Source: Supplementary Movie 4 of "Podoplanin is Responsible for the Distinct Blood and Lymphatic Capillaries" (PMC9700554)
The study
The authors culture human dermal blood endothelial cells (BECs) and lymphatic endothelial cells (LECs) together, silence the genes folliculin (FLCN) or podoplanin (PDPN) with siRNA, and test how the two cell types interact.

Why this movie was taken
It is one condition of a two-colour wound healing (gap closure) assay. The two populations are seeded in separate wells of an insert on culture plastic and left 24 h; the insert is then removed, leaving a cell-free gap. Red: BECs treated with FLCN siRNA (BECΔFLCN). Green: LECs (control siRNA in the matching figure). The dyes mark which population a cell came from, not gene activity. Single panel. The text says imaging was hourly for up to 48 h, but the methods give other intervals; this file has 35 frames with no printed clock or scale bar.

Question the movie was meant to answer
How do FLCN-silenced BECs and LECs move and arrange themselves relative to each other in the gap?

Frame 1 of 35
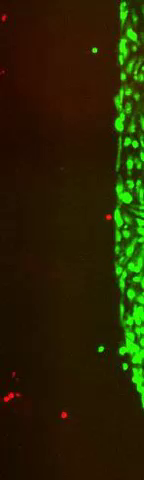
Two endothelial populations that normally build separate vessel networks are about to migrate towards each other across bare culture plastic. Blood endothelial cells (BECs) and lymphatic endothelial cells (LECs) each form cohesive monolayers, held together by VE-cadherin junctions. When an edge is freed, contact inhibition is lost on that side, and endothelial cells generally extend lamellipodia and pull their followers forward. In other work, FLCN restrains the transcription factor TFE3; without FLCN, BECs can switch on PROX1, a lymphatic identity gene, and abnormal blood-lymphatic connections form in mice. The assay asks whether FLCN-silenced BECs still keep apart from LECs or instead intermingle with them. The dyes report only each cell's origin, so any identity change must be inferred from behaviour.

The system is close to its starting state, with the gap still open. The LECs form a dense sheet with a nearly straight margin, where several cells lie stretched along the edge, as expected where the insert wall confined them; the sheet's taper at one end probably follows the well's corner. No leading cells clearly project into the gap yet. Only scattered BECs are visible on the opposite side, so their main front probably lies outside the field or is sparse. The few isolated, rounded cells of both types in the gap were probably dislodged when the insert was lifted, and may be loosely attached or dying.

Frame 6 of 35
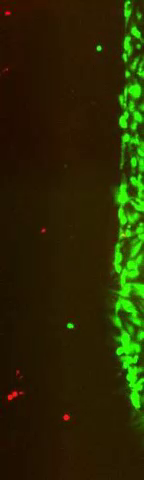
The LECs are switching from a resting margin to a migratory one: they polarise towards the free space before their cell bodies have moved far. Over the first few frames the edge barely changes, then dim, fan-like fringes spread from it, mostly along its middle and lower stretches. These are probably lamellipodia, thin enough to hold little dye, pushed out by Rac-driven branched actin and anchored by new adhesions to the plastic. Several LECs near the front in the lower half now lie obliquely or point into the gap instead of along the edge, but they remain in contact with the sheet, consistent with collective migration. The upper margin is still nearly straight, so activation is uneven.

The BECs show no comparable response; the few in view stay put, and no front has arrived. One rounded BEC crosses the gap in large jumps and disappears, and a lone rounded LEC also shifts abruptly. Both were probably carried by the medium rather than crawling, supporting poor attachment.

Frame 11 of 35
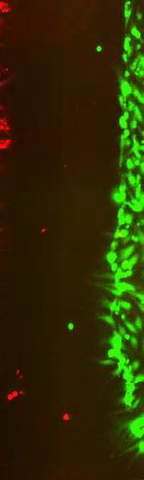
Both endothelial populations are now advancing, still too far apart to touch, so free space, perhaps with soluble cues, rather than contact must be drawing them in. BECs begin entering opposite the upper LEC margin around frame 9, and by frame 11 several separate groups are in view, with faint streaks beside them that may be thin leading processes. This confirms that their main front lay outside the field; its starting position is unknown, so its speed cannot be compared with that of the LECs.

In the lower half, LEC fringes have sharpened into tapered protrusions aimed across the gap, and spaces widen between the cells behind. Leaders are probably pulling on followers through actomyosin and stretching the sheet faster than it refills. More LECs spread in at the lower corner. The upper margin has barely moved, though one cell there starts to protrude.

The isolated cells of both types neither spread nor crawl, so they contribute nothing to closure.

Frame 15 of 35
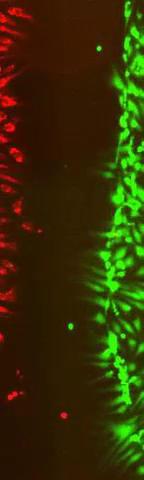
The FLCN-silenced BECs now advance as a broad front, entering along roughly the upper two-thirds of the gap while the lower third stays empty apart from the rounded cells. Most are elongated towards the open space, and the earlier streaks resolve into tapered cells and processes, supporting their reading as leading edges. Dark spaces separate many BECs, but dim lamellae may still connect them, so junction loss cannot be inferred. Their bodies move steadily in each frame, so speeds can now be compared within this interval: tracked BECs advance further than most upper and middle LEC margin cells.

The LECs mainly extend long, thin protrusions first, with bodies trailing, probably until new adhesions bear enough traction to pull them forward. Activation spreads upward as new protrusions appear along the previously quiet margin, perhaps because neighbours transmit tension through junctions. The lower-corner LECs advance most, fanning into free space on two sides.

The fronts have not met, so intermingling remains untested.

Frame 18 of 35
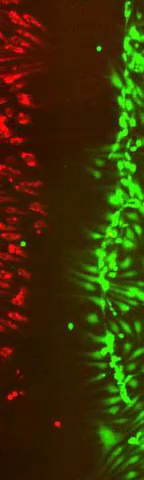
The BECs sustain their advance into the gap, while only parts of the LEC margin keep pace. BEC bodies move forward in every frame and others fill in behind, so a front several cells deep, with loosely spaced, elongated cells, stays supplied by followers. Dye-labelled bodies alone cannot tell whether junctions persist between them, and without a control, FLCN loss cannot be credited with the speed.

LEC leaders are drawing away from a slower edge. One mid-margin cell elongates, then its body pulls forward on a thinning link, probably as front traction exceeds the hold of its neighbours. The lower-corner LECs nearly match the BECs, whereas a bright, clumped cord at the edge lags behind dimmer, spread cells, probably because it is piled up and less attached to the plastic.

The fronts remain apart. A rounded LEC appears abruptly beside the BECs in frame 17, so it probably drifted there and is not intermingling. The small BEC-dye spot within the LEC margin predates contact and is probably debris.

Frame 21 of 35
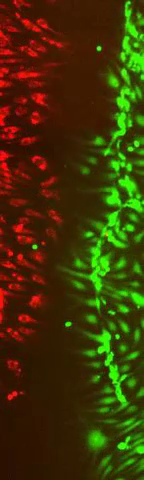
The two populations are closing on each other fastest through the middle of the gap, where long LEC protrusions now reach to within about a cell length of BEC bodies. BECs still advance in every frame without turning aside or slowing obviously, so nothing yet suggests that they sense the LECs. Contact-dependent repulsion or mixing can only be judged after touch.

More LECs are leaving the cord of piled-up cells. Several dim, tapered bodies widen their lead frame by frame, and one loses its visible link, although thin membrane contacts could persist. The lower cord creeps forward largely intact, probably dragged by spread cells around it, while the upper margin hardly moves.

The rounded LEC beside the BECs now travels steadily at roughly their pace, so it is probably stuck to them and carried along, still not intermingling. The rounded BEC in the lower gap vanishes after frame 18, consistent with weak attachment.

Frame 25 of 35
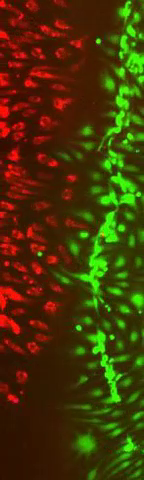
The two populations are making their first apparent contacts through the middle of the gap, so their response to each other can begin to be tested. Individual LECs, rather than the sheet, reach the BECs first: two dim, tapered leaders slide their bodies forward until their tips lie beside BEC bodies. Dye cannot show whether membranes touch or junctions form.

The early response is mixed. One leading LEC stalls and turns along the interface as a BEC nears, possibly contact inhibition of locomotion, in which touch suppresses protrusion towards the other cell. Yet that BEC keeps creeping forward, and a neighbour elongates into space between LECs. Nothing retreats, but this is close apposition at uneven fronts, not established intermingling.

The cord still lags, and the upper and lower gap remain open, although an upper BEC leader advances clearly. Contrary to the last note, the rounded LEC now falls behind neighbouring BECs, so it is at most loosely stuck to them.

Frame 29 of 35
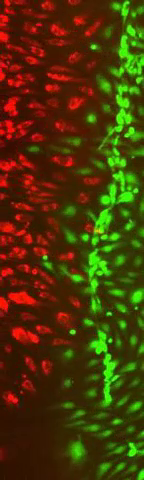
The two populations now interdigitate through the middle of the gap, as individual cells slip past one another rather than halting at a common border. In the upper middle, a file of LECs pushes between BEC bodies, its leader moving deeper in every frame, while neighbouring BECs advance the other way. Lower down, the LEC that had stalled does not resume its forward path: it keeps sliding along the interface while the dim BEC beside it slips past towards the cord. Contact, or the BEC's approach, may have redirected this LEC, but it did not turn the BEC back. A second tapered LEC just below responds differently, its body advancing between BECs in every frame, so the response varies from cell to cell. One BEC slows on reaching the LEC cord, perhaps because the piled-up cells obstruct it.

An upper BEC leader elongates and swings obliquely near the LECs, so contact may redirect some cells without repelling them. This is early, local mixing; neither heterotypic junctions nor an effect of FLCN loss can be inferred.

At the lower edge, LEC protrusions shorten as the bodies catch up, suggesting traction is now moving them. The gap there remains open.

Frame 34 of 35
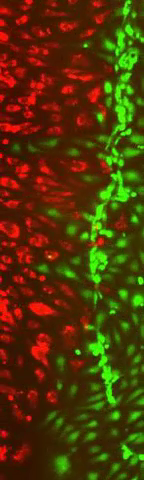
Mixing now goes past the original LEC margin: at least three FLCN-silenced BECs cross the cord. The mid-margin BEC that had slowed spreads through it over frames 30-33 and lies among LECs behind it, a brighter BEC passes through a nearby break over frames 32-34, and a dim one emerges behind the lower cord by frame 34. The piled-up cells were therefore only a brief obstacle; BECs probably squeezed through or beneath loosely attached bodies, since the two dyes overlap during passage. In the opposite direction, the LEC file pushes deeper between BECs, but its leader slows to about a quarter of its earlier pace, probably as BECs crowd its path.

Near the top, a small, dim BEC bends round a larger neighbour and threads between two LECs, which become more compact as the nearer one slips back towards the cord. This is the first clear retreat, from crowding or contact repulsion; the dyes cannot distinguish these.

The rounded LEC that had drifted among the BECs is overtaken by one of them at frame 30. Its spot then shrinks by about half, gains BEC dye and travels with that cell. The BEC has probably crawled against it or engulfed it, as endothelial cells can do with dying cells (PMC5712531); fusion is less likely. BECs are also entering the lowest gap as LECs there keep advancing, leaving a narrower opening.

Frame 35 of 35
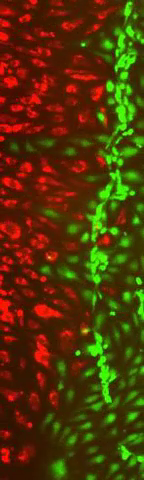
The two populations are still mixing when the recording ends, with no sign of settling into a sharp border. Through the middle, the LEC file's leader edges only slightly further between BECs. The BECs that crossed the cord remain among LECs, and the brighter one now lies fully behind it, so entry was not a brief probe.

In the lower gap, several cells of both origins shift along the interface towards its more open end, and two BECs lengthen in that direction. They are probably steering by free space as the direct route becomes crowded, although repulsion between the two types could also turn them. The lowest gap is narrower but not closed.

A compact LEC beside the cord is now largely overlapped by BEC dye, where only its tip was overlapped in the previous frame. A BEC lying over it, debris or engulfment would explain this better than fusion.

FLCN-silenced BECs and LECs can therefore intermingle here, but this movie alone cannot credit FLCN loss or a change in identity.

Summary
When the insert is lifted, both endothelial populations gain a free edge, and cells at it polarise, crawl and draw followers after them. At frame 1 the gap is open, with LECs packed along a nearly straight margin. By frame 6 LECs put out fringes, probably lamellipodia, and by frame 11 these have become tapered protrusions. FLCN-silenced BECs enter around frame 9 and by frame 15 form a broad, loosely spaced front. LECs advance unevenly: dim, spread leaders pull away from a bright cord of piled-up cells that lags behind. First apparent contacts come near frame 25. One LEC stops advancing and slides along the interface, but by frame 29 cells of both types slip past one another. By frames 34-35 at least three BECs have crossed the cord, while an LEC file sits deep among BECs with its leader slowing. From frame 30 a rounded LEC is overtaken by a BEC, shrinks and takes on BEC dye, perhaps engulfed. The lowest gap narrows without fully closing. If imaging was hourly, first contact came about 24 h into the recording, which ends near 34 h; the interval is uncertain.

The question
The movie answers this partly. It clearly shows both populations advancing into the gap and then intermingling locally: they interdigitate by frame 29, and BECs are among LECs behind the cord by frames 34-35. No sharp border or general retreat forms. Contact or close approach still has local effects: one LEC is redirected along the interface from about frame 21, one slips back by frame 34, and cells turn along the lower interface by frame 35. Mixing is incomplete, since most cells remain among their own kind. In the paper's unsilenced BEC-LEC movie (Movie 3), the fronts meet only near frames 33-35 and, six to eight frames later, still mostly face each other, whereas here the fronts typically overlap by about 60 µm (if the magnification matches Movie 1's scale bar) eight frames after contact. That fits more mixing after FLCN loss, but it is one field each, with different cell density and display, and Movie 3 ends soon after contact. The BEC-BEC control (Movie 1) also interpenetrates. The dyes cannot show junctions or changed identity, and the recording ends too early to exclude later sorting.

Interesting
First, LECs enter BEC territory in single file (frames 29-35). Followers may use a leader's path or matrix trail, or stay joined by VE-cadherin. The file is clear, its cause uncertain. Live junction and matrix labelling, with ablation of the leader, would separate these.

Second, the LEC cord persists from about frame 18 to the end while spread LECs leave it and BECs pass through it. It may hold poorly attached or dying cells piled up by the insert, or a strongly cohesive cable. I favour poor attachment, with moderate confidence. Viability dye, confocal depth imaging, and actin and VE-cadherin staining would test this.

Third, an unusually large, diffuse LEC-dye body enters at the lower corner by about frame 8 and advances with its neighbours to the end. It could be a polyploid or senescent leader, or a rounded clump above focus. Confidence is low; nuclear labelling, z-stacks and a senescence assay would decide.

